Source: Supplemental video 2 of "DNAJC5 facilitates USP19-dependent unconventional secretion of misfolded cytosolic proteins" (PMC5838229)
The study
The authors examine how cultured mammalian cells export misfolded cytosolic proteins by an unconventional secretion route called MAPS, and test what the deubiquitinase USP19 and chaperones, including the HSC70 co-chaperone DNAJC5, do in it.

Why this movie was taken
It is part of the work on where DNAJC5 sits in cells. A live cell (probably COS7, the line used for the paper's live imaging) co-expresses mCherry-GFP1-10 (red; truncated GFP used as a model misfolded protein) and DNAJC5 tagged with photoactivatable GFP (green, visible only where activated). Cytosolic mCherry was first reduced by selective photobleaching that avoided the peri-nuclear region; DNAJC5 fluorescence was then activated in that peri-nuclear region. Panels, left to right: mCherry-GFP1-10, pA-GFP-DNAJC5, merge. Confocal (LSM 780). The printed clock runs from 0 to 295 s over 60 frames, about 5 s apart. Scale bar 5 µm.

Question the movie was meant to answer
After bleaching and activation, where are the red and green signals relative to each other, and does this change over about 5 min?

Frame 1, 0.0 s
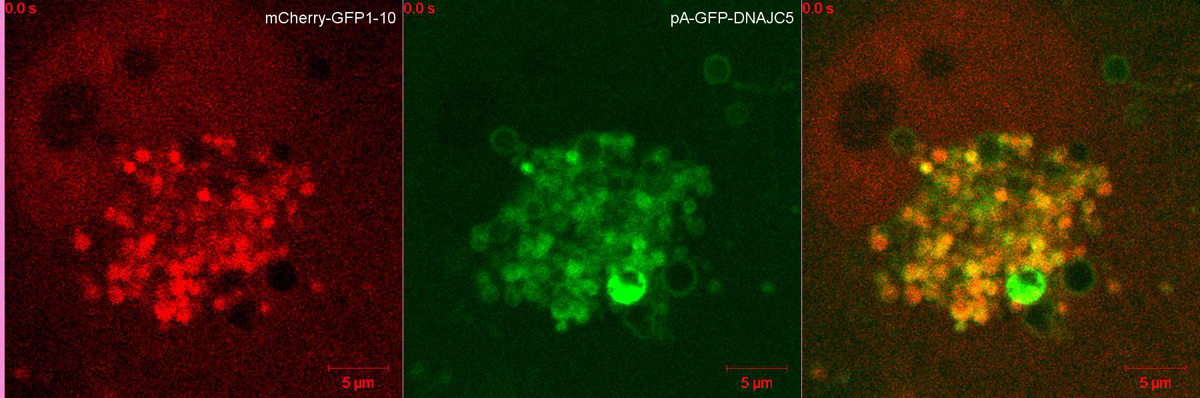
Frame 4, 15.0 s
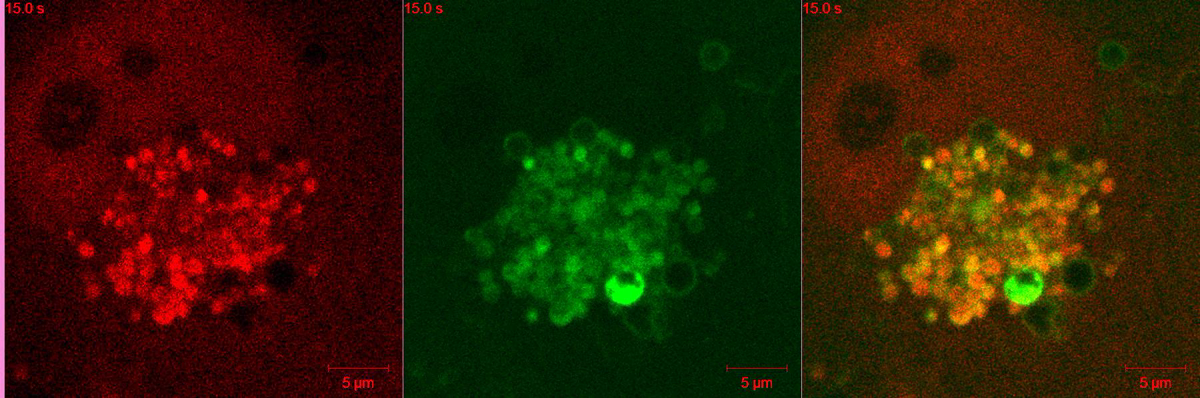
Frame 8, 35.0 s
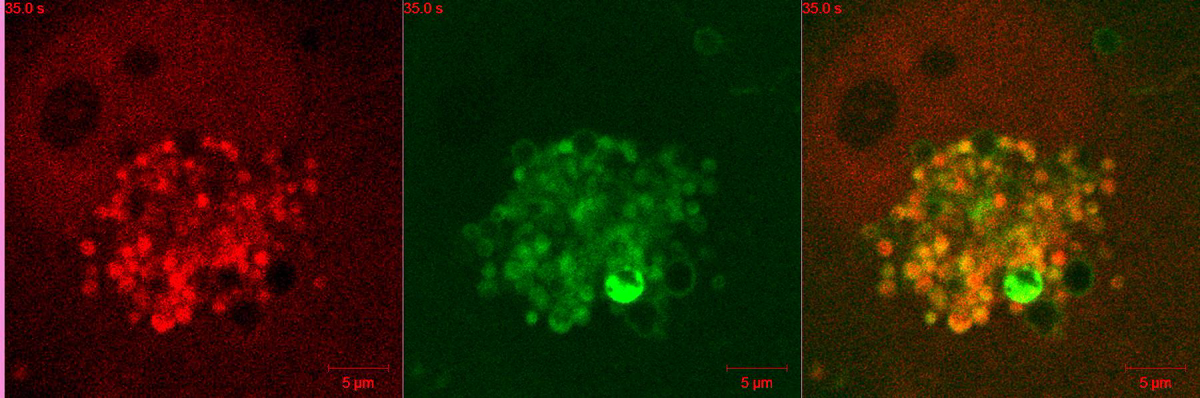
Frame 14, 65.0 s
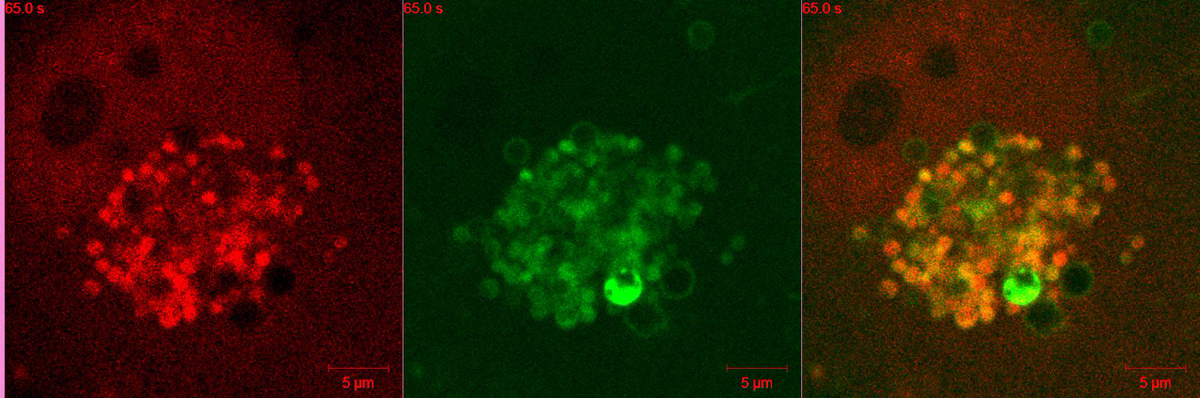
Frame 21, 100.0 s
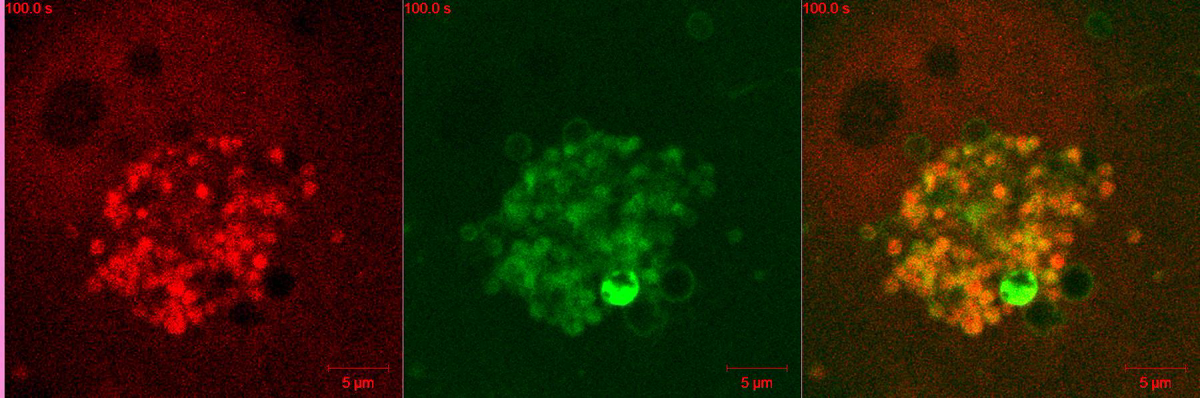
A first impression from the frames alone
DNAJC5-rimmed vacuoles never take up the misfolded cargo, although they sit among cargo-filled vesicles. Seen: several 2-3 µm vacuoles keep a thin DNAJC5 rim while their interior stays dark for mCherry. The largest is darker than the surrounding cytosol in every frame, and cargo-filled vesicles press against its edge. Inference: DNAJC5 on a membrane is not enough to load this cargo. The vacuoles may lack a loading factor, may be a different endosome class (for example swollen early endosomes or macropinosomes), or may have taken up cargo and destroyed it. mCherry usually survives acid and proteases, which makes destruction less likely. DNAJC5 is the proposed cargo chaperone, so a stable DNAJC5-positive, cargo-negative compartment shows where loading fails.

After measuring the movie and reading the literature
Some DNAJC5-rimmed vacuoles look empty of misfolded cargo
In one cell, four large vacuoles carrying the chaperone DNAJC5 on their rim stayed darker inside than the cytosol while they could be followed, beside small cargo-filled vesicles, but a vacuole holding one ordinary vesicle's worth of cargo would look just as dark.

Tests that the strong claim needs, and their outcome, come first. Identity of the vacuoles: cannot be tested, no marker. Repeat in another cell with cargo and DNAJC5: none available, 0 of 2 movies. Dilution: tested, and it came out against the claim.

Cells that overproduce DNAJC5 collect a misfolded protein, mCherry-GFP1-10, in endosomes near the nucleus. The first reader proposed that some large vacuoles wear DNAJC5 but never take up this cargo.

The appearance is real in this one cell. All four vacuoles that could be followed are darker inside than nearby cytosol in every tracked frame: three in 60/60 and one in 54/54. A fifth was lost. The best case, on the lower flank, is about 2.8 µm wide with a DNAJC5 ring throughout and a lumen at 18% of cytosol. Its core changes by -0.35±0.51 grey levels in 295 s, while cargo vesicles in the same channel peak near 187. The other three show small rises relative to cytosol, which light from other planes could give and which filling could also give. The distant one is partly green inside.

Dark does not mean cargo-free. When the cargo of each measured small vesicle is spread through a sphere of 2.8 µm, the median prediction is 6.8 grey levels; the flank vacuole's core is 8.0. The estimate is rough because vesicle widths are blur-limited, but a vesicle that loaded and then swelled would look as dark as one that never loaded. So 'never take up' and 'loading fails' are untested, not shown.

What they are is inferred. Fig. 3d of the source shows a large Rab9-rimmed vacuole with a dark lumen touching cargo-filled Rab9 vesicles in cells given DNAJC5, and the largest Rab9 vacuole in video 1 has a weak DNAJC5 rim in 30/30 frames. Swollen late endosomes are the simplest reading. Rab5 vacuoles in video 3 look similar, and lysosomal destruction is open. Prior bleaching is unlikely, since cargo vesicles touching the vacuole stayed bright and dark holes also lie inside the cluster.

The paper states that perinuclear DNAJC5-positive lysosomes lack GFP1-10 and cites this movie as similar (Fig. 6e), although the cluster here is mostly cargo-positive. It does not discuss empty vacuoles. Later work reported enlarged endosomes without alpha-synuclein with mutant DNAJC5, and more filled ones with the wild type (PMC9876576). What is left as new is a live view of a DNAJC5 rim on a large dark vacuole in one cell. Useful next: total cargo per vesicle against diameter, with Rab9 and LAMP1, in cells with and without added DNAJC5.

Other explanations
1. A true loading failure, with DNAJC5 on the rim but import off (10%). For: no rise in V1. Against: five minutes only, no uptake rate measured in filled vesicles, dilution fits.
2. Lysosome, cargo destroyed (8%). For: the paper calls perinuclear DNAJC5-positive, GFP1-10-negative structures lysosomes; GFP1-10 is degraded in lysosomes. Against: mCherry usually survives (established knowledge); no LAMP1 here.
3. Early endosome or macropinosome (5%). For: video 3. Against: Fig. 3d Rab9 equivalent; endogenous DNAJC5 looks largely separate from EEA1 in Fig. S6B (by eye).
4. Cargo bleached beforehand or imaging artefact (2%). For: bleach region not drawn for this movie, V3 lies outside the cluster. Against: bright cargo vesicles touch V1, dark holes lie inside the cluster, V1 edge sharp. For V2, light from other planes matters.

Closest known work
PMC5838229 (opened), nearest: Fig. 3d, same arrangement, Rab9 rim instead of DNAJC5; Fig. 6e, DNAJC5-positive cargo-negative lysosomes in fixed cells with USP19.
PMC9876576 (opened, passages): enlarged Rab5-Q79L endosomes exclude alpha-synuclein with DNAJC5 L115R; wild-type DNAJC5 raises the fraction containing it. Differs: forced swelling, other cargo; no wild-type DNAJC5-rimmed empty endosome found in passages read.
PMC9809949 (opened, passages): paGFP-DNAJC5 with mCherry-GFP1-10 in COS7; DNAJC5 enters endolysosome lumens. No empty rimmed vacuole found.
PMC9127312 (opened, passages): review, lumen entry an open question. PMC8766765 (opened, passages): extracellular vesicles, not close.
Left as new: only the live view of a wild-type DNAJC5 rim on a large dark-lumen vacuole for 5 min, in one cell.

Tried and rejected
Dilution test came out against the stronger claim. Cannot be run here: Rab/LAMP identity, cargo plus DNAJC5 in a second cell, DNAJC5-free control, longer imaging, bleach map. Red shell at V1 rim: none beyond the cluster glow gradient. V4 tracking failed twice. A second seed on V2 landed on other structures early and was dropped. Scale-bar reading failed. V2 lumen against radius: r = -0.44, consistent with a shrinking section; V3: -0.05, so radius does not explain V3's small rise. Blobs in the first cargo control include merged vesicles. Seven searches found nothing closer (one more limit: abstracts only).

